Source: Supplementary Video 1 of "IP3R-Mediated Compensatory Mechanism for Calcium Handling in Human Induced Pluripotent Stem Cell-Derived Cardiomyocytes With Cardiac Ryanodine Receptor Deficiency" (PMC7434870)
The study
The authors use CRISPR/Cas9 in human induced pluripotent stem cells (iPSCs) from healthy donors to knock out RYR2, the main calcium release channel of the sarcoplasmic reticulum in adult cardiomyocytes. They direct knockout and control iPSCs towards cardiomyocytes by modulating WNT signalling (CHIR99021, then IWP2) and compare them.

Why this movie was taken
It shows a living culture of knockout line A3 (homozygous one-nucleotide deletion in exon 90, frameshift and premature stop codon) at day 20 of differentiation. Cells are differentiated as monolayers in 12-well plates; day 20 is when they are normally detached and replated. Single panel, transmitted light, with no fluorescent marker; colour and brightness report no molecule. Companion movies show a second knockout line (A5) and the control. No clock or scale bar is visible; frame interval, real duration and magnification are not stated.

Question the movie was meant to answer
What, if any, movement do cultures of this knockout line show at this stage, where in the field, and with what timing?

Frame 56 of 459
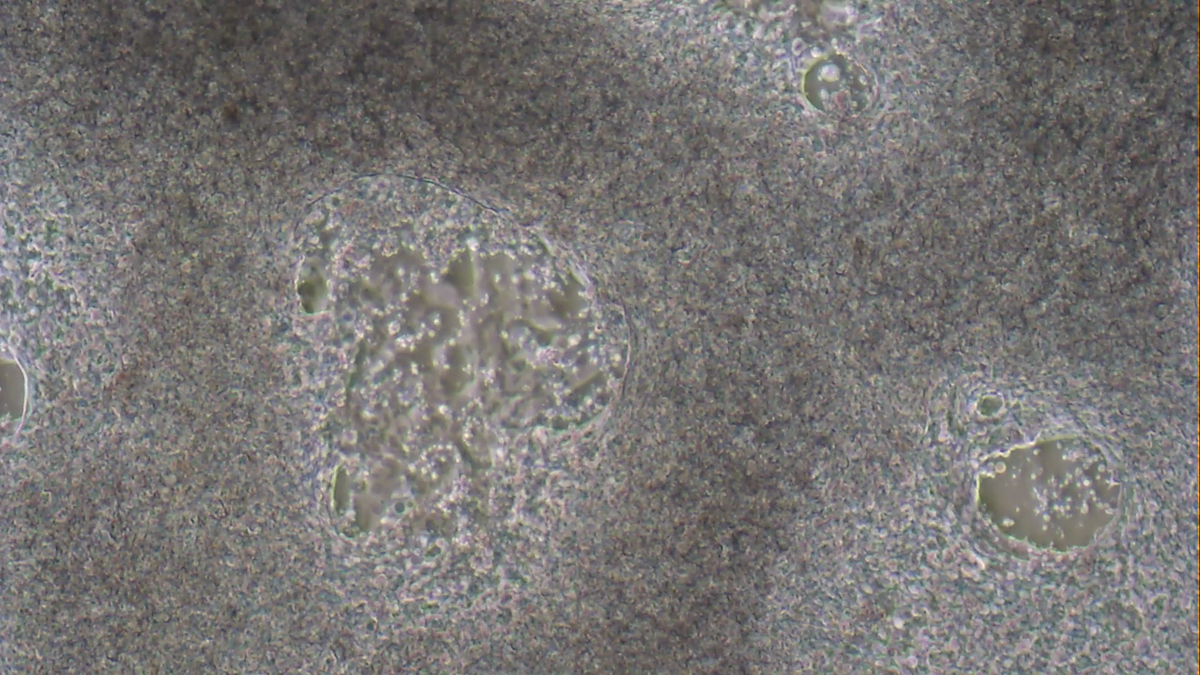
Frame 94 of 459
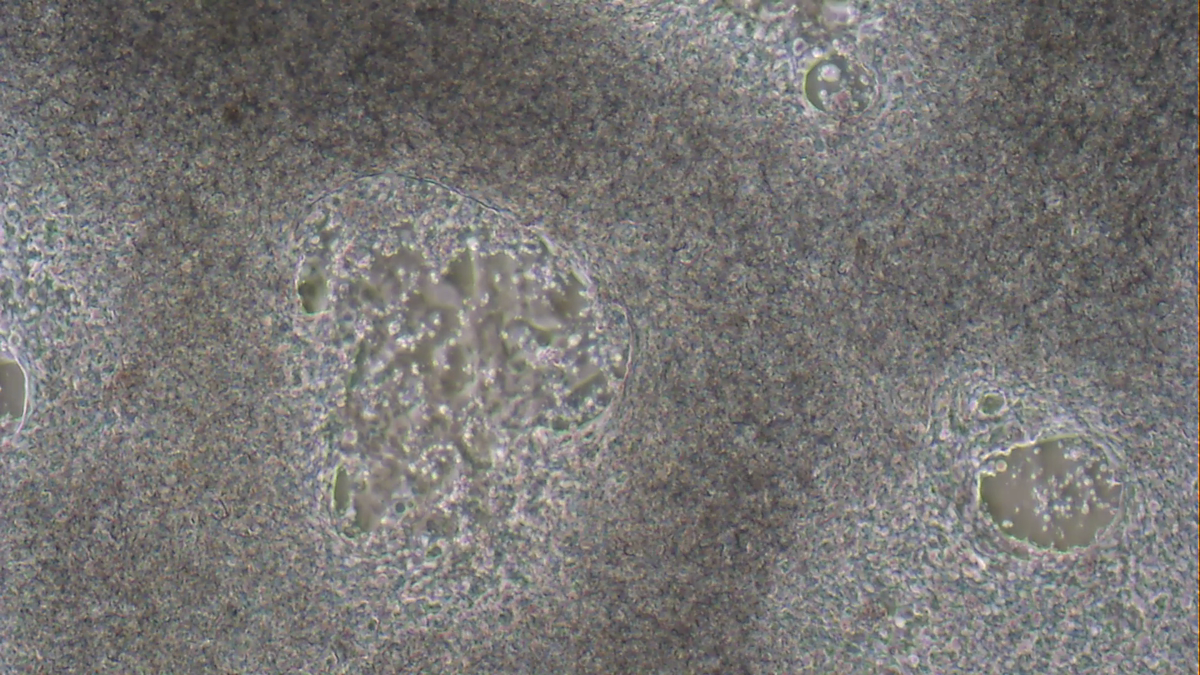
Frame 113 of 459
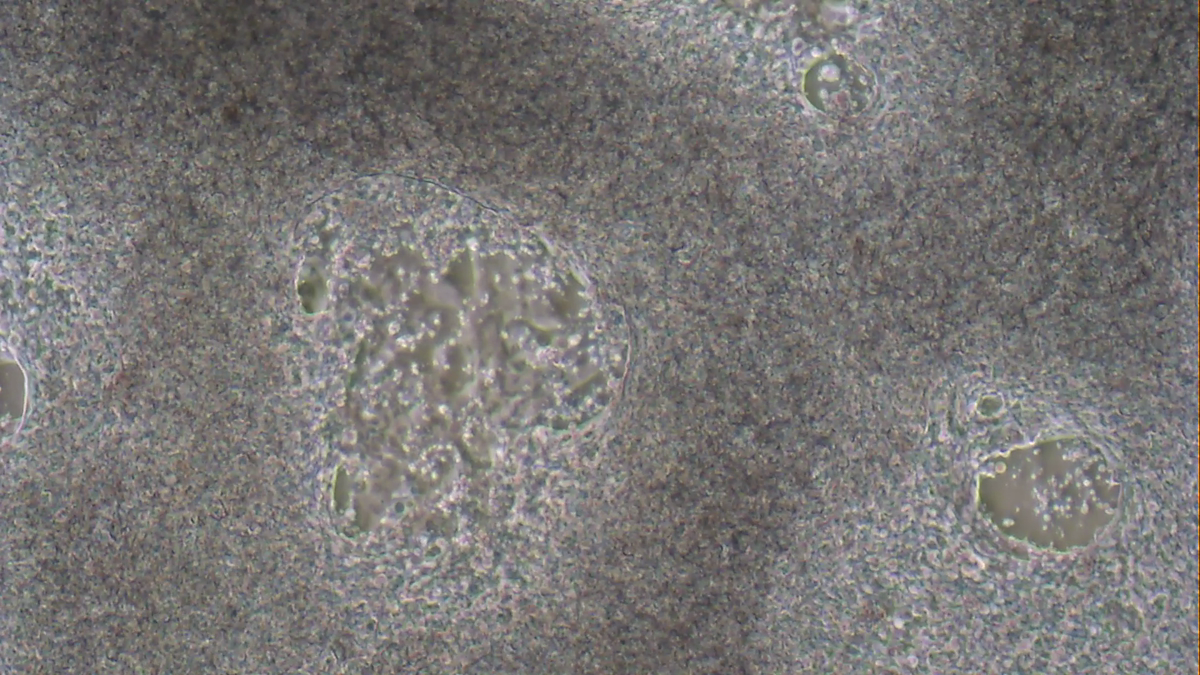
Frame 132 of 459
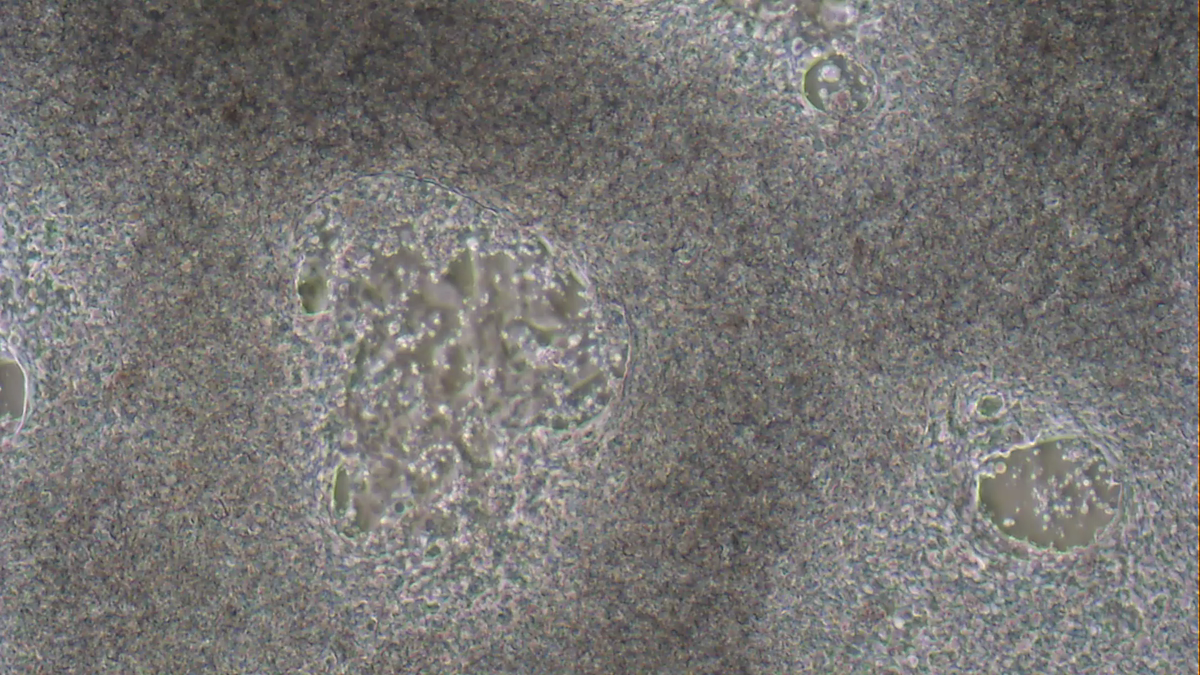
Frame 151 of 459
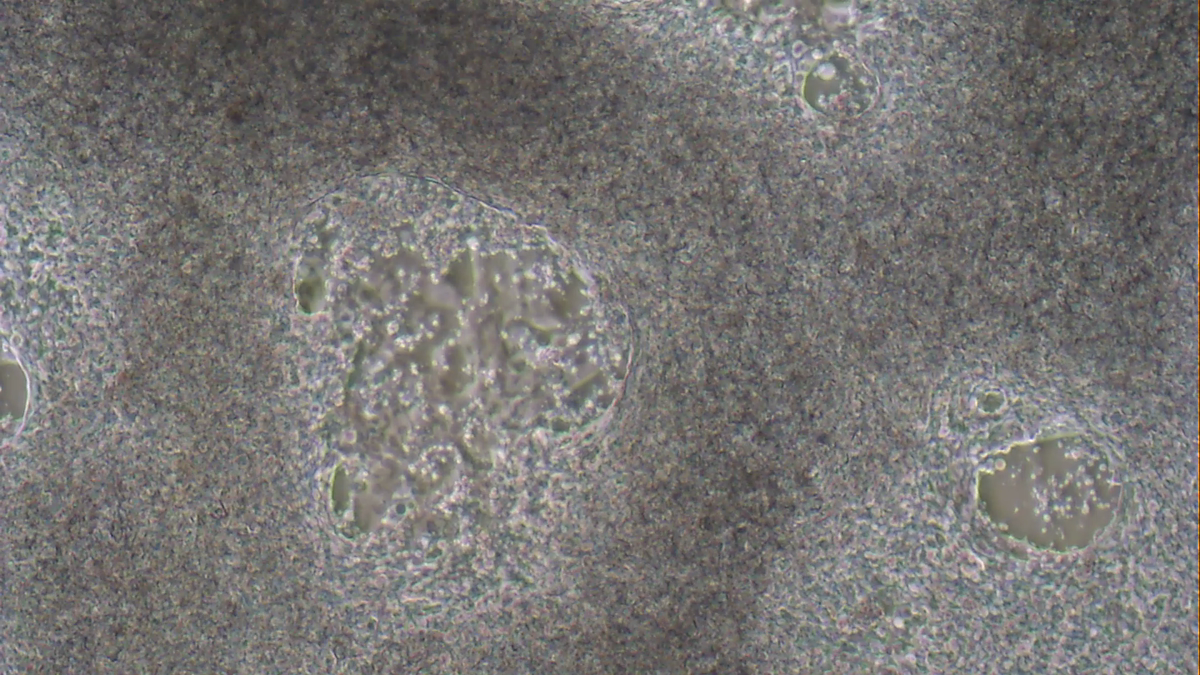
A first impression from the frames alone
Twitch duration may follow genotype rather than beat rate. The notes give time above half-shortening as about 11 frames in A3 and 12 in A5, although their cycles differ greatly (about 55 and 33 to 34 frames). The control stays shortened for about 17 frames, yet its cycle (45 to 46 frames) lies between the two. Twitches normally shorten at faster rates, so rate alone does not easily produce this grouping. If frame rates match, two independent knockout lines share a brief twitch while their pacing differs in opposite directions from control. Inference: loss of RYR2 release may truncate the calcium signal while leaving rate to other, line-specific factors. The frame rates are unstated and there is one field per line, so this is a lead rather than a result.

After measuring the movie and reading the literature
Knockout heart cells' "shorter beat" is not supported
In the one film of normal heart cells each patch moves one way and then back the other during a beat, which makes the beat look long; the shortening of the tissue itself lasted no longer, by most measures, than in the one film of each of two lines lacking RYR2.

Limits first: one field per line, no verified clock, no pacing, and no calcium signal to separate active shortening from passive pull. No genotype effect could be established from these three movies; I can only ask whether the stated grouping is one of twitch duration.

The raw numbers are roughly right. Beats recur every 54.8 (A3), 33.5 (A5) and 45.6 (control) frames, and the whole-field difference signal stays above half for 11.2, 10.9 and 15.8 frames. This holds locally too: tiles give medians of 11, 9 and 16, and displacement lasts 8.5, 10 and 15 frames.

But displacement is not shortening. In the control, 90% of blocks point the opposite way late in the beat from early, against 13% in A3 and 19% in A5. By frames 22-25 of the folded beat 56% of the control field is stretched. The 16 frames thus join two opposite movements. Area shortening itself has medians of 7.0-8.5 frames in control, 8.3-8.5 in A3 and 11.4-14.8 in A5. With light smoothing 9 of 17 control sites exceed the A3 median, 0 of 17 exceed the A5 median and none reaches 15 frames. Aligning every block to its own onset cuts the control mean from 14.1 to 7.9 frames (986 blocks), while A3 changes only from 9.0 to 8.7.

Against this reading: field-mean shortening strain is longer in control (12.8) than A3 (8.8), though shorter than A5 (15.3); heavy smoothing weakens the alignment effect; and a neighbour's pull may cut local shortening short. Flow recovered a known imposed motion (9.8 against 10.1 frames).

The clock is unsafe. The control contains regularly repeated frames, about 17 fresh images per 30; the knockouts do not. Real-time 15-second clips are plausible, not proven.

Known biology leans the other way. The paper reports longer, slower calcium transients in A3 and slower decay in A5, and infers prolonged cycles. Mouse RYR2-null cardiomyocytes at days 19-21 have a calcium half-duration of 613 against 211 ms. Neither measures day-20 human twitches. Passive stretch in ordinary iPSC-cardiomyocyte sheets has been proposed before.

Conclusion: in these three movies the grouping follows direction reversal in one control field, not shortening time. Why that field is asynchronous is untested. Shorter twitches in knockouts are not supported.

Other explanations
1. RYR2 loss truncates the twitch (first reader). FOR: displacement and pixel-difference durations, whole-field and local; A3 below control in field-mean strain. AGAINST: A5 is longer than control in all field-mean and local shortening medians; A3 is not consistently shorter (9 of 17 control sites above its median, 2 of 13 with more smoothing); paper and mouse knockout calcium transients are longer or slower, not shorter. About 0.05.
2. Clocks differ. FOR: repeated frames only in control; no frame rate in the passages read. If A3 and A5 were taken at about 17 per second and replayed at 30, A3's 11 frames would equal about 19 control frames (arithmetic), reversing the order. AGAINST: three clips of 449-459 frames with a codec-like jump every 15 frames suggest 15 s at 30 fps (inference). About 0.1 as main cause; it alone blocks any cross-movie claim.
3. Pixel-difference saturation with larger motion: real but about 10%; control displacement still lasts 15.9 frames first to last. Contributor only.
4. Field geometry: A3 and A5 have ridges, mounds and holes, the control is near-uniform. Confounded with line; may itself set the asynchrony. Compatible with the best explanation; about 0.1 as an independent cause.
5. A5 never rests fully between beats, so its width depends on baseline (11 to 15 frames by metric); the A3-A5 match is partly coincidental.

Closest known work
PMC7434870 (source, opened): same lines; calcium duration and decay longer in A3, decay longer in A5. Differs: replated cells at about 80-90 days, calcium not motion.
PMC6042741 (opened), nearest independent: mouse ESC-derived RYR2-/- cardiomyocytes, days 19-21; calcium half-duration 613 vs 211 ms, slower beating, shorter action potential (196 vs 279 ms). Opposite to the lead for calcium; no contraction duration in the passages read.
PMC7511828 (opened): motion vectors in human iPSC-cardiomyocyte sheets; motion order departs from electrical spread, central region may be passively stretched. Same confound, wild type only.
PMC3984432 (not opened; listing): video analysis of single cells.
Left as new: nothing biological; only the description that this control field's motion reverses.

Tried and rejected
My earlier idea that the long duration exists only in the field sum: rejected, local displacement and local pixel difference are also long in control (15 and 16 frames); what is short is local shortening. First principal component of control displacement: unusable, motion reverses. Lamp-flicker clock: beat and 15-frame harmonics only. Sample-and-hold as cause: rejected. Saturation as sole cause: rejected. Heavy smoothing for strain: too few sites (3, 5, 2) to judge.

